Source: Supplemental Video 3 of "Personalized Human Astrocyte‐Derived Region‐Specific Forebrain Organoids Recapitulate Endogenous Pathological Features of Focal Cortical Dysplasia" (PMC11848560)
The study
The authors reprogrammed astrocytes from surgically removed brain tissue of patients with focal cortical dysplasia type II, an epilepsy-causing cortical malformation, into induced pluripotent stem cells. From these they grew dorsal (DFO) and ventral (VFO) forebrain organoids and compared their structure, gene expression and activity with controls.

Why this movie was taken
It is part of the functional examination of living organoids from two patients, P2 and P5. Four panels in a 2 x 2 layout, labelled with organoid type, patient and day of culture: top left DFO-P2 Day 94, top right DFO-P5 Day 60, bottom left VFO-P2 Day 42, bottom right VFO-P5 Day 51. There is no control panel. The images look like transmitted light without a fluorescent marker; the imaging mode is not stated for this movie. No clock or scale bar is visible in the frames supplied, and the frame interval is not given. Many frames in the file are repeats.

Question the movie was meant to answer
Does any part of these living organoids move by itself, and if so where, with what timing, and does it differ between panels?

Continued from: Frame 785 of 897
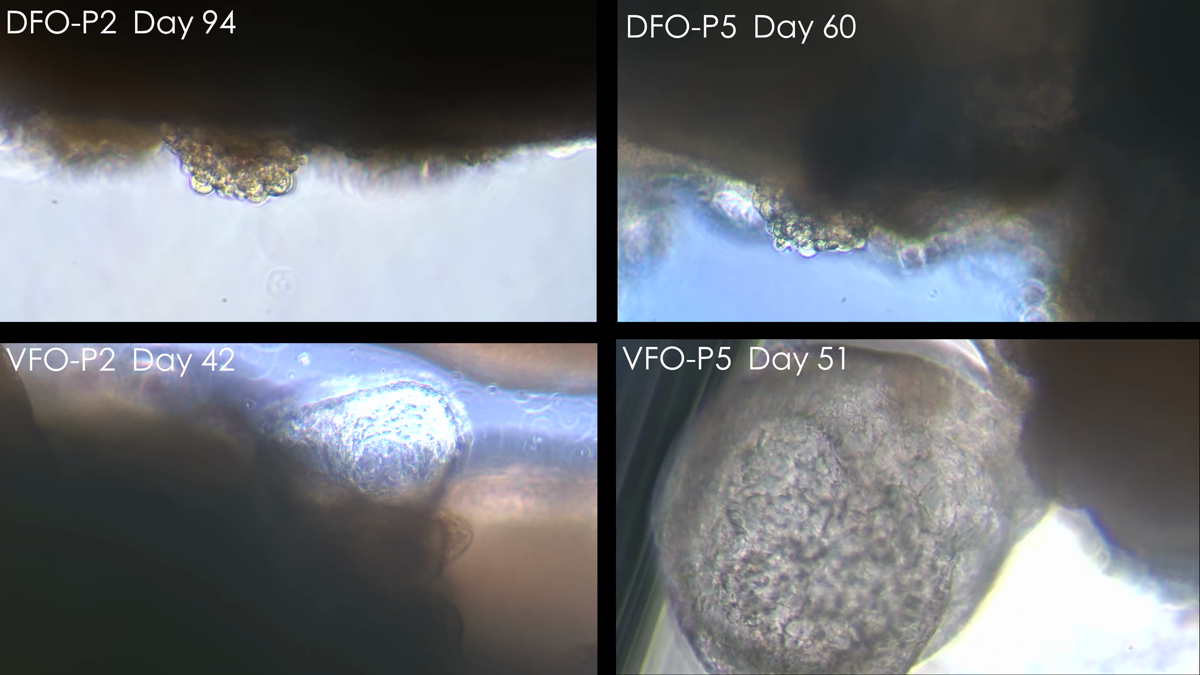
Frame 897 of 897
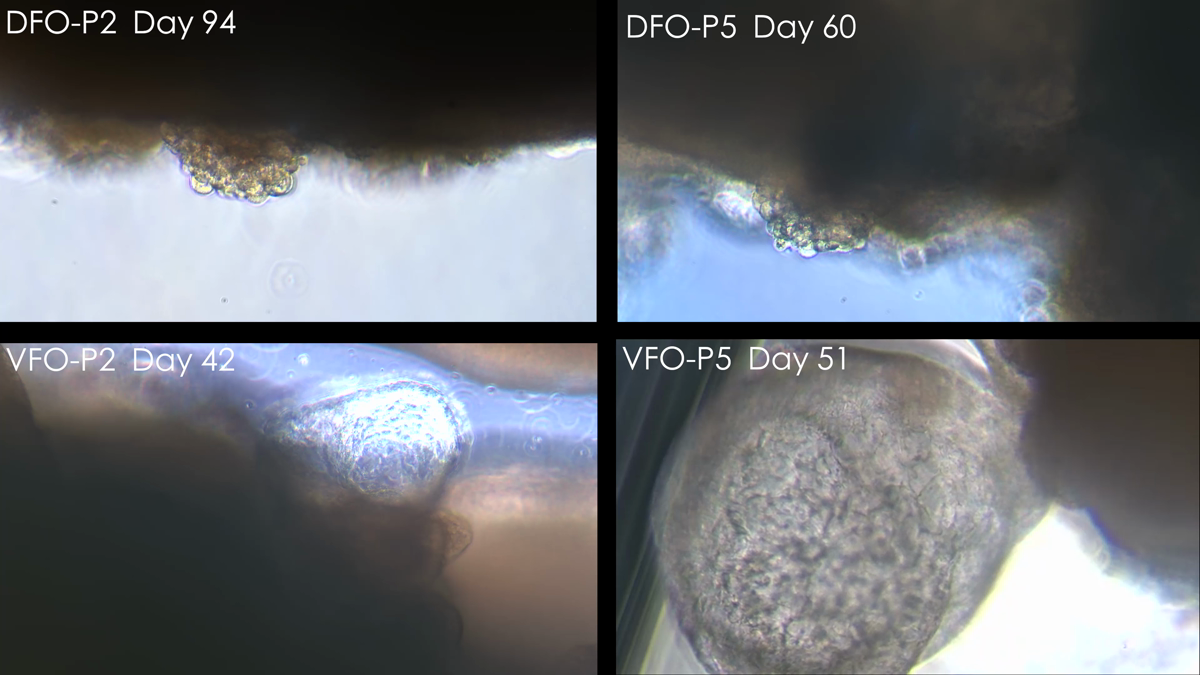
The P2 ventral outgrowth stops pulsing. It had contracted every 20 to 26 frames, but nothing follows its pulse at frame 777 although about four more were due by the end. Particles in the same dish keep shifting, so the panel is not simply frozen. The patch has either failed or entered a long pause, which a slowing pacemaker or loss of coupling between the cells could explain; the movie cannot say which.

The other three organoids keep beating. The P2 dorsal cluster moves at frames 815, 849 and 883, still about 34 frames apart. The P5 dorsal cluster moves at 825 and 879, now 54 frames apart, the longest interval it has shown. The P5 ventral flank pulls in every 24 to 28 frames, and the last frame shows it relaxing after its contraction at about frame 893, so the tissue does not end the movie at rest. No organoid has shortened or detached.

The loose particle below the P5 dorsal tissue creeps along the margin toward the refractile cluster, without reversing at the beats. Slow convection fits best, although weak ciliary flow could also move it one way.

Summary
The organoids are dense patient-derived neural tissue with thin margins and outgrowths, and a part of every one moves by itself. The refractile cell clusters on both dorsal margins and the translucent outgrowths of both ventral organoids contract briefly and recoil, each at its own rate. The P5 ventral outgrowth (day 51) contracts 36 times, about every 25 frames, its lower flank drawing in by about half a percent of its width. The P2 ventral outgrowth (day 42) gives smaller pulses, about 34 of them every 20 to 26 frames, and stops after frame 777. The P2 dorsal cluster (day 94) rocks 26 times at a steady 34 frames. The P5 dorsal cluster (day 60) moves 20 times and pulls the neighbouring lobe toward it; its intervals lengthen from about 39 to 54 frames.

Brief pulls with full elastic recovery fit contractile, muscle-like cells better than cilia, but no marker confirms them. A smear of the whole P5 dorsal margin at frames 467 to 475 is probably a jolt or video fault, not a beat. Particles in the dorsal dishes drift slowly without following the beats.

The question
Answered for where and when, not for why. All four panels move locally: the dorsal refractile clusters and the ventral outgrowths. The opaque tissue beside them stays nearly still, and the four rhythms are unrelated, so shaking or a shared playback fault cannot explain them. Mean intervals are about 34 frames (P2 dorsal), 44 (P5 dorsal), 24 (P2 ventral) and 25 (P5 ventral). If playback is real-time at 25 to 30 frames per second, these are roughly 35 to 75 beats per minute; beating near 45 per minute has been reported in one set of iPSC-derived heart muscle cells (PMC5016736). The interval is not given, so the true rate is unknown.

The panels do differ: the ventral outgrowths beat faster than the dorsal clusters, and only the P2 ventral outgrowth stops. With one organoid per panel, different ages and no control, this cannot be linked to organoid type, patient or disease.

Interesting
1. The P2 ventral outgrowth slows from about 22 to 26 frames between pulses, then stops while particles in its medium keep shifting. I am confident of the arrest within this movie, unsure whether it is a pause or failure. Longer recording, with temperature and light controlled, would tell.

2. The P5 dorsal cluster slows while its excursions stay as large, and the P2 dorsal cluster does not slow. Pacing may therefore change separately from contractile force. In the paper's Supplemental Video 4, fluorescent cells on the margins of P2 and P5 dorsal organoids brighten repeatedly, in P5 almost simultaneously at two sites and with lengthening intervals. If that signal is calcium, coupled excitable cells could drive the beat. Imaging calcium and motion in the same cluster would test this; tetrodotoxin against L-type calcium channel blockers would separate neuronal from muscle-type drive.

3. The moving patches could be off-target cardiac, smooth or skeletal muscle, or myofibroblast-like cells in the wall; I cannot choose. Troponin T, smooth-muscle actin and skeletal myosin staining, and a myosin inhibitor, would. Cilia are unlikely as the source, because several cells move together and then pause for most of each cycle.

